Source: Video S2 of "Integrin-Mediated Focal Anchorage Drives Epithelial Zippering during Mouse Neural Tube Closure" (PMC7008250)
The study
The authors ask how the paired neural folds become joined progressively along the body axis of mouse embryos, and what adhesion between surface ectoderm cells and the underlying matrix does in this process.

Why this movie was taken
Fixed embryos show cell shapes at only one moment, so living wild-type E9.5 embryos were cultured whole and filmed by confocal microscopy around the open posterior neuropore, the still-unclosed caudal part of the neural tube. Membrane-targeted tdTomato (unrecombined mTmG reporter), shown in grey, marks cell outlines. Each frame is made from a z-stack of about 50 planes, digitally processed to isolate the surface ectoderm, in dorsal view. The stated interval is 7 min 30 s; the frames carry no clock or scale bar. The field was re-centred by hand at each time point. The paper describes an additional colour-coded panel, but only one grey panel is seen here.

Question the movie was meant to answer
How do the shapes, borders and positions of surface ectoderm cells near the fusion site change over time, if at all?

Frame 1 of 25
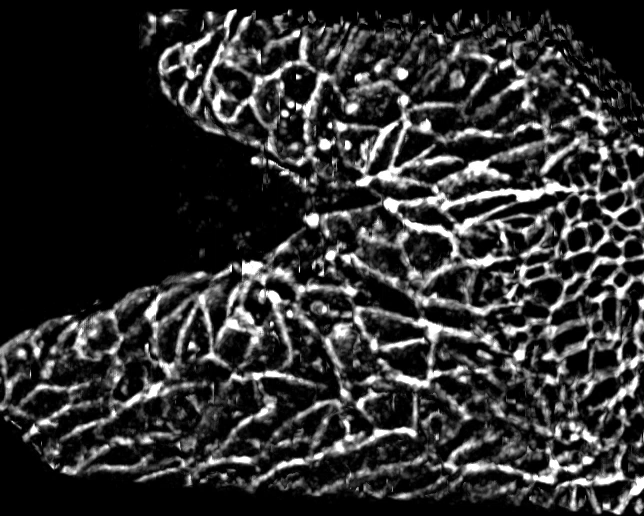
The surface ectoderm is being caught partway through joining across the dorsal midline. This thin epithelium covers the neural folds and meets the neuroepithelium along their rims. In mouse spinal closure, ectoderm cells of the two folds meet at a zippering point that advances caudally, leaving a continuous sheet over the new neural tube. Other work describes F-actin cables along the rims (PMC10618430), ectodermal protrusions across the gap (PMC4846376), and a need for integrin beta1 at the zippering point (cited in PMC10618430). Membrane tdTomato reports none of these directly; it shows only outlines, so the experiment asks whether cells at the junction change shape, shorten borders or swap neighbours as closure proceeds.

Here the folds still diverge around the open neuropore and converge rostrally to a narrow cleft. At its rostral end, borders of several cells from both folds gather at two bright points, so these cells taper toward the midline; a third bright point sits farther caudally, on one rim that still faces the gap. Just rostral to the cleft, cells are elongated along the body axis. That elongation is typical of the newly closed midline, and border ablation elsewhere argues against axial stretching as its cause (PMC10618430). Cells flanking the folds are larger and variably oriented, while those farther rostral are small and compact. The compact cells may be ectoderm closed earlier, or neuroepithelium showing where the extracted surface dips. The bright membrane spots near the rims could be blebs, protrusions or debris.

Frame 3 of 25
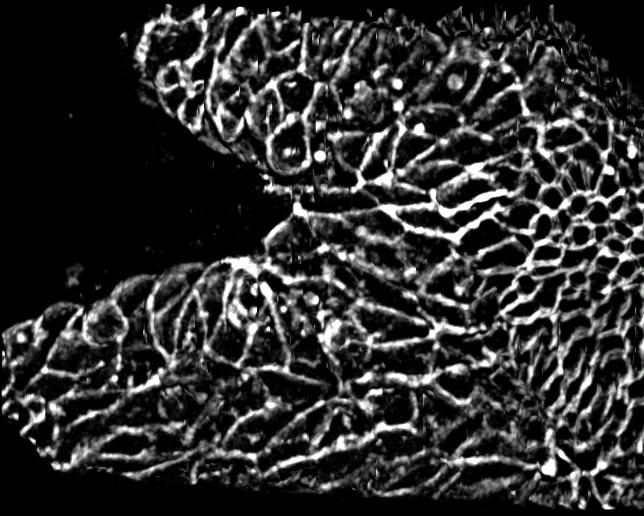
The two neural folds appear to gain a surface-ectoderm connection just caudal to the earlier apex, and the apex steps caudally past the flanking rim cells by about a third of a large rim cell's width. A bright membrane point on one rim and the opposing rim draw together over the first interval, then become joined by a short, thin bridge. Cell borders now converge on this point, including those of a tapered rim cell that has become clearly outlined. This fits caudal zippering, probably begun by a protrusion and consolidated by adhesion, though outlines alone cannot show either. The bridge encloses a slender dark space running to the old apex, which could be a dimly outlined, elongated cell or a small gap not yet sealed.

The small rostral cells also lie closer to the fusion site, and the elongated cells between look shorter. Tissue shortening could explain this, but so could tilt of the curved embryo. No neighbour exchange can be established.

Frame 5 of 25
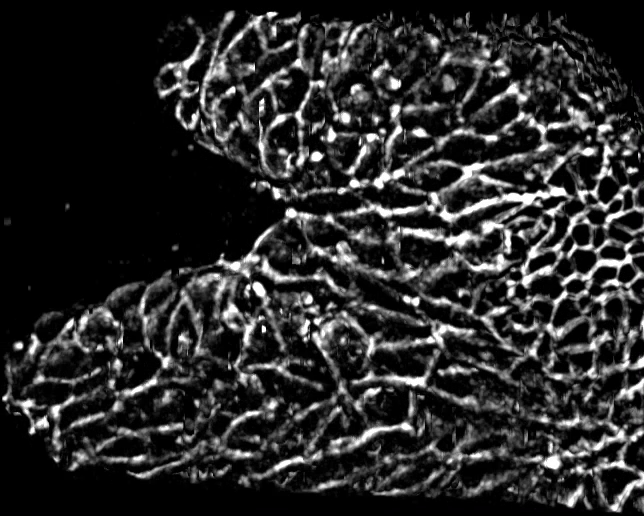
The neural folds hold the connection they had gained, but zippering does not clearly progress over these two intervals. The bright junction at the narrow end of the neuropore stays close to the opposing rim, and the tapered rim cell caudal to it still borders open space. The thin bridge itself becomes harder to resolve, so whether it has matured into a stable adhesion remains uncertain. The slender compartment behind it persists, still compatible with an elongated cell or an unsealed slit.

Rostral to the fusion site, midline cells first look foreshortened and crumpled, then stretched again along the body axis, while the small, compact cells shift relative to them. Such a rapid reversal, together with altered outlines on the flanks, suggests embryo tilt or motion during the z-stack rather than contraction and relaxation. The earlier apparent shortening is therefore weak evidence for tissue shortening. Cells near the junction keep their tapered, axially elongated arrangement, and I cannot identify a neighbour exchange.

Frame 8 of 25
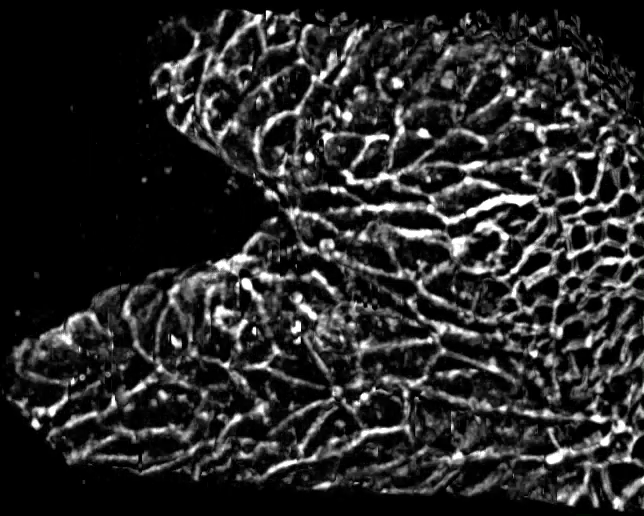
The surface ectoderm now appears to consolidate its caudal link between the folds. The membrane contact that was hard to resolve in the last note returns on the next frame. By now it is a continuous oblique line running from one rim, across the cleft apex, into the border behind the tapered rim cell of the opposite fold. Its persistence over about 15 minutes favours a real attachment over chance overlap, probably adhesion maturing after first contact, though membrane label cannot show junction assembly. The slender compartment behind it still has paired long borders, so a sealed slit and an elongated cell remain possible. The tapered cell still faces open space, so zippering has not clearly passed it.

Farther rostral, several long, bright cell borders persist, suggesting slow remodelling without clear neighbour exchange. Where elongated cells meet compact ones, a rounded, strongly outlined profile emerges, possibly a cell rounding for mitosis or a local fold. The compact cells' slanting on one flank more likely reflects embryo tilt.

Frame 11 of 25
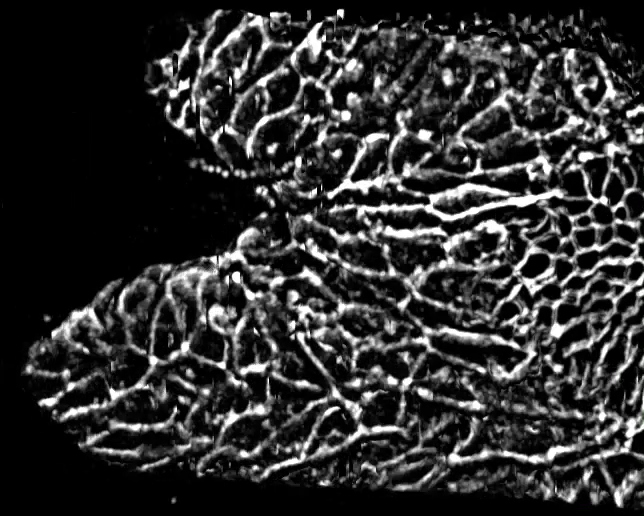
The folds stay joined at the midline, and the apex edges caudally past the flanking rim cells by only about a fifth of a large rim cell's width over these 22 minutes, close to the scatter of the measurement. The opposing rims remain close at the cleft apex, but the once-continuous oblique contact breaks up beside the tapered rim cell. It may be remodelling or slipping out of the extracted surface. A thin, beaded membrane strand now runs caudally from the apex alongside one rim. It could be a protrusion or stretched membrane tether, but it appears only at the end and does not span the gap.

Just rostral to the apex, cells keep their long axial borders, and one spindle-shaped cell becomes especially well outlined. The elongation need not mean axial stretching: in other wild-type embryos, border ablation found no axial excess of tension in such cells (PMC10618430). The rounded profile passes through a whorl of nested contours and ends as an oval outline without visible division, which favours a local bulge or fold over mitosis. The compact cells regain crisp polygonal outlines beside the elongated ones, but no neighbour exchange can be traced.

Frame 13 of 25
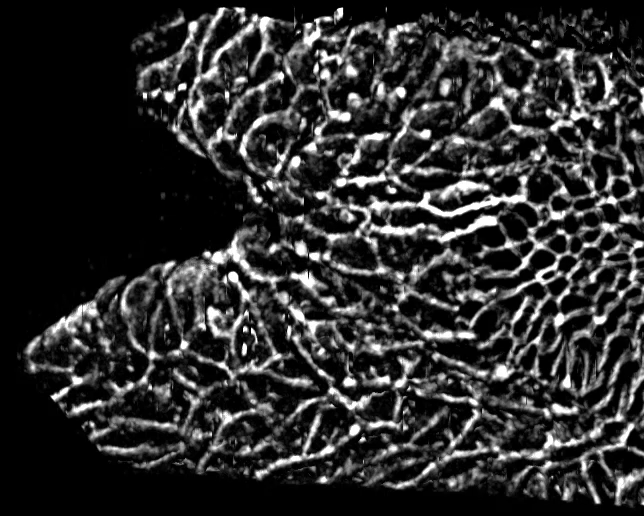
The surface ectoderm's joining point moves slightly farther caudally along the folds, by roughly a fifth of a large rim cell's width, while rim cells on both sides still crowd the cleft apex. The lower-lying rim cell, previously tapered, now bulges toward the opposing fold with a rounded, hooked outline and a fainter contour above it. It may be flattening against its neighbour or reaching across, but a dark slit remains between them. The beaded strand is gone by the first interval, leaving only scattered spots in the gap, so it was not a lasting bridge.

Rostrally, compact polygonal profiles abruptly replace the rostral ends of the elongated cells during the second interval. The spindle-shaped cell loses its rostral tip while its caudal corner and bright border hold position. That one-sided truncation argues against contraction or neighbour exchange, and suggests the extracted surface dipped below the ectoderm. The compact cells are therefore probably underlying neuroepithelium, at least in part.

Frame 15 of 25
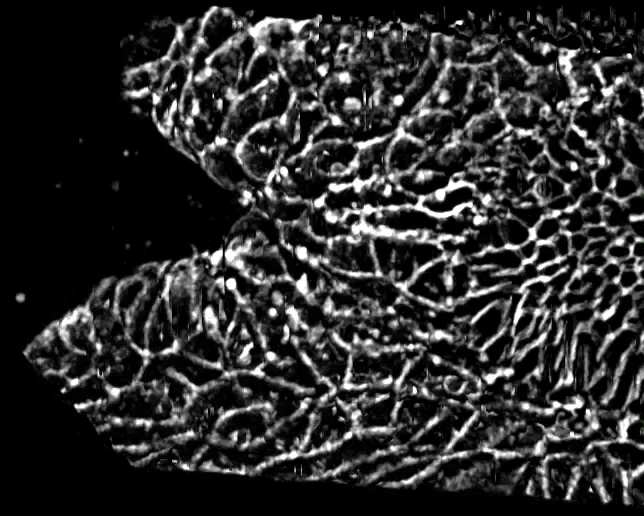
The surface ectoderm appears to narrow the last slit at the cleft apex, as the bulging rim cell meets the opposing fold. Over the first interval the faint contour above this cell extends as a membrane veil toward the bright cluster on the other rim. By the second, the cell has a dim, smooth, dome-shaped outline that nearly or actually touches that cluster, leaving a sharper notch. Active spreading, such as a ruffle, could do this; in other mouse embryos ectoderm at the spinal fusion point bears filopodia and ruffles, with ruffles alone from about 24 somites (PMC4846376). Because a faint contour preceded the veil, however, the dome may equally be the cell's own body coming into the extracted surface. Actin is not labelled, and earlier contacts faded, so stable adhesion is unproven.

Behind the apex, cells of both folds still gather at this point, and a polygonal midline cell keeps its borders, with no traceable neighbour exchange. The elongated cells' bright borders become wavier and lose more of their rostral ends beside the compact cells. That suggests further dipping of the extracted surface or tilt, rather than shortening.

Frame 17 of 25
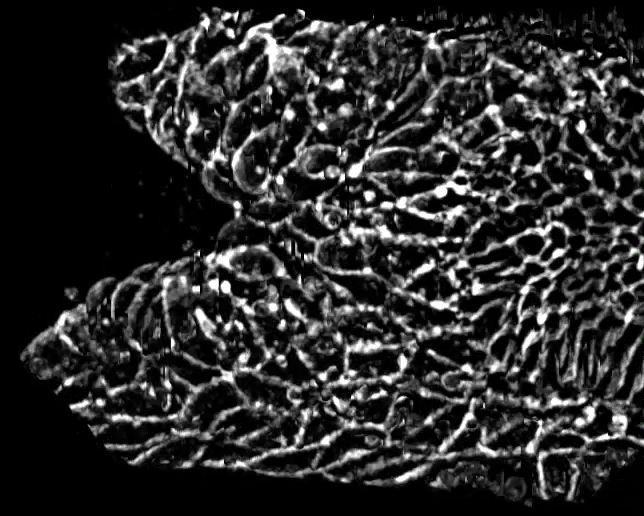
The two folds appear to turn their near-touch into a broader contact, and the joining point moves caudally past the flanking rim cells by about a fifth to a quarter of a large rim cell's width. The dome on one rim persists, the bright cluster opposite shrinks to a point, and by the end a short membrane border joins them, blunting the notch. Just behind it, a small spindle-shaped cell becomes clearly outlined between the folds. This fits adhesion bringing rim cells into the closed sheet, a small step of zippering, though earlier contacts faded.

The dome persists over several frames, and a separate oval cell is now outlined behind it. It is therefore more likely a rim cell's own body than a transient ruffle.

On the flank just rostral to the apex, several cell borders abruptly gather at a bright node, which shrinks but remains, with tapered cells fanning from it. Border shortening into a rosette-like vertex is possible; a local membrane fold could look the same. Nearby axial borders fragment, probably through shifts in the extracted surface, so neighbour exchange remains unproven.

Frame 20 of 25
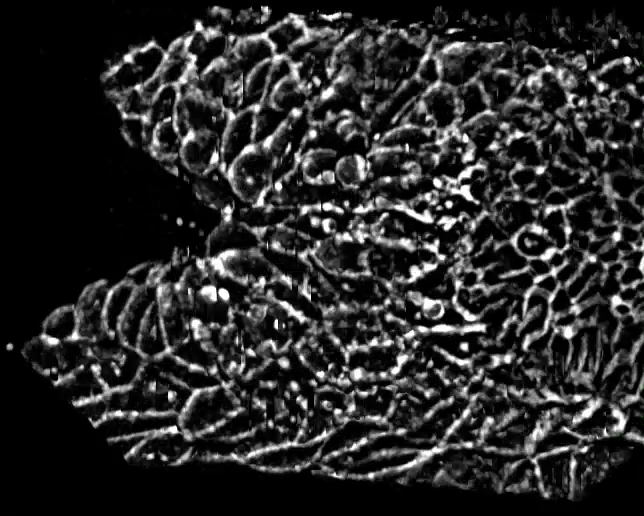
The folds hold the narrow contact at the apex, which creeps caudally past the flanking rim cells by a small amount, too little in this interval alone to call a zippering step. The contact nearly disappears at the first interval, when a row of small vesicle-like spots lines the gap, then returns with the same rim cells beside it. That brief loss probably reflects surface extraction more than detachment. By the end, the dome-shaped rim cell tapers to a peak at the bright contact, and a pear-shaped cell of the opposite fold also points its bulging end there. These shapes fit rim cells pulled toward a shared adhesion, though tension and adhesion molecules are unlabelled.

The bright flank node I considered a possible rosette becomes an isolated blob, disappears, and is followed at nearly the same place by a smooth round body with one bright side. Tapered cell borders still fan from that spot. Neighbours converging on a rounded body would fit a cell being extruded; a bleb or debris remains possible, and a rosette formed by border shortening is now less likely. Among the compact cells, one gains a ring with a central spot, perhaps a dying or rounding cell, with no division visible. Neighbour exchange remains untraceable.

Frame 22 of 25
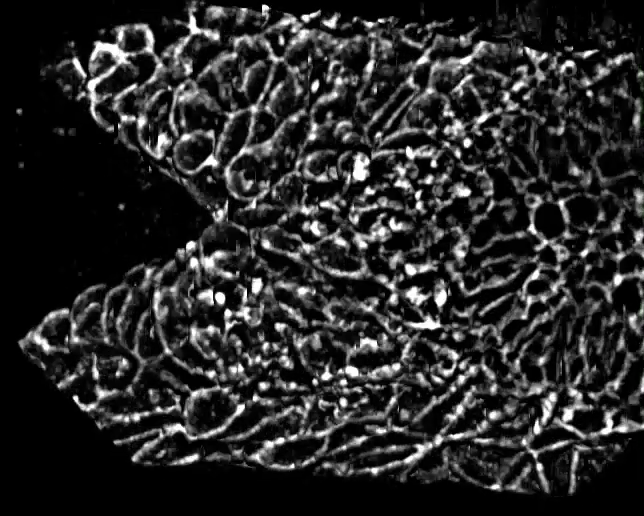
The folds hold their narrow join for another 15 minutes while it creeps slightly farther caudally, which strengthens the case for real adhesion at the apex. The dome-shaped cell still meets the contact, and the pear-shaped cell stays just behind it. On the pear-shaped cell's fold, the dim rim cell beside the gap now shows a smooth, nearly straight edge leading to the contact. This fits a rim carrying an actomyosin cable, since an F-actin cable runs along this margin in other mouse embryos (PMC10618430), but neither tension nor actin is reported here.

Among the compact cells, the ringed profile gives way to two larger, round, dark profiles sharing a bright border. They resemble daughters, but they look too large, and surrounding outlines change at the same time, so a deeper extracted plane is likelier than division. The same shift probably explains why the midline cells lose more of their rostral ends to granular membrane. The flank body keeps its round outline, while its bright side grows into an irregular clump and tapered borders still fan from beside it. This favours a dying or extruding cell over a simple bleb, with debris still possible. Neighbour exchange remains untraceable.

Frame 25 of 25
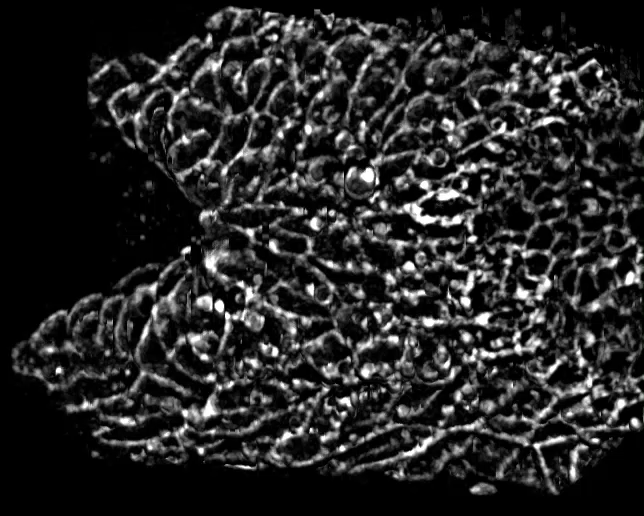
The folds keep their narrow join to the end, with rim cells from both sides still converging on one point like half a rosette. Such semi-rosettes are lost without integrin beta1 at the zippering point in other embryos (cited in PMC10618430), but matrix adhesion and tension are unlabelled here. The contact dims, brightens, then ends as a small rounded membrane knob; zippering over these last 22 minutes is too small to resolve. Just rostral to it, several long axial borders fan back into the closed midline, so the cells' elongation appears sustained.

Beside one rim, a small ring swells into a round, nested profile over two intervals and is gone at the third, fitting a bleb or shed body rather than a bridge. The flank body stays spherical throughout, its bright clump shrinking to a cap on a sharply bounded outline, which favours a dying or extruded cell.

The paired dark profiles persist, then vanish as the surrounding rostral outlines change together, again suggesting a shifted extracted surface. Across about three hours, small shifts add up: the apex moves caudally relative to the rim cells by a little more than one large cell's width, and the pear-shaped cell, first level with it, ends about one cell width behind. Neighbour exchange is neither shown nor excluded.

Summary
The surface ectoderm closes the spinal neural tube by joining rim cells of the two folds at an apex that moves caudally, leaving a continuous sheet behind. Single intervals show little zippering, but small shifts accumulate. Relative to tissue on both rims and behind the join, the apex moves caudally by a little more than one large rim cell's width in three hours. It steps forward by frame 3, holds until about frame 9 (60 minutes), then advances slowly until about frame 24. About half of the advance falls after frame 13 (90 minutes). Tilt and the missing scale bar leave the absolute rate uncertain.

An early bridge (by 15 minutes) becomes a continuous contact by frame 8 (52 minutes), then breaks up. A rim cell then bulges into the cleft (frame 13, 90 minutes) and meets the opposing fold by about 120 minutes. Afterwards a narrow contact mostly persists to frame 25 (180 minutes) while creeping caudally. Cells behind the apex stay elongated along the axis; in other embryos, ablation argues against axial stretching as the cause (PMC10618430). Matrix anchorage and actomyosin could contribute to the arrangement, but only membranes are labelled. The small rostral polygons are probably partly neuroepithelium.

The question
This movie answers the question partly. Cells at the fusion site change shape: rim cells bulge or taper toward the opposing fold (frames 13, 15 and 20), and borders from both folds converge there, like half a rosette, most clearly at the end (frame 25). Positions change too: the pear-shaped cell starts level with the apex and ends about one cell width behind it.

The rim from the apex to the far foot of the first lower-fold rim cell shortens by roughly a third, but some neighbouring stretches of rim shorten nearly as much. Selective shortening of gap-facing borders is therefore not shown. The possible flank rosette proved unconvincing. Neighbour exchange is neither shown nor excluded, because most cell identities were lost as the extracted surface shifted.

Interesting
1. Several lower-fold rim cells are narrow and arched, with long axes across the rim (frames 20 and 25), whereas midline cells behind the apex lie along the body axis. Cells may reorient as they join, or these may be separate populations. The contrast is fairly clear, reorientation is speculative. Mosaic labelling could track individual cells, and laser cuts could test whether the scalloped rim is under tension.

2. The apex keeps advancing while its visible contact forms, breaks up and re-forms. Closure may therefore not depend on any one contact lasting, or the breaks may be only apparent, from surface extraction. Confidence in the overall advance is fairly high, in the early pause low to moderate. Fiducial marks and adhesion or matrix reporters would help.

3. Beside the closing midline, a bright node (frame 16) is followed at nearly the same place by a sphere with a bright side (frames 20 to 25), while tapered borders fan from the spot. This could be a dying or extruding cell, a bleb or debris. Confidence in its presence is high, in its identity low. Live caspase and nuclear reporters could distinguish these, and blocking apoptosis could test whether death matters for closure.

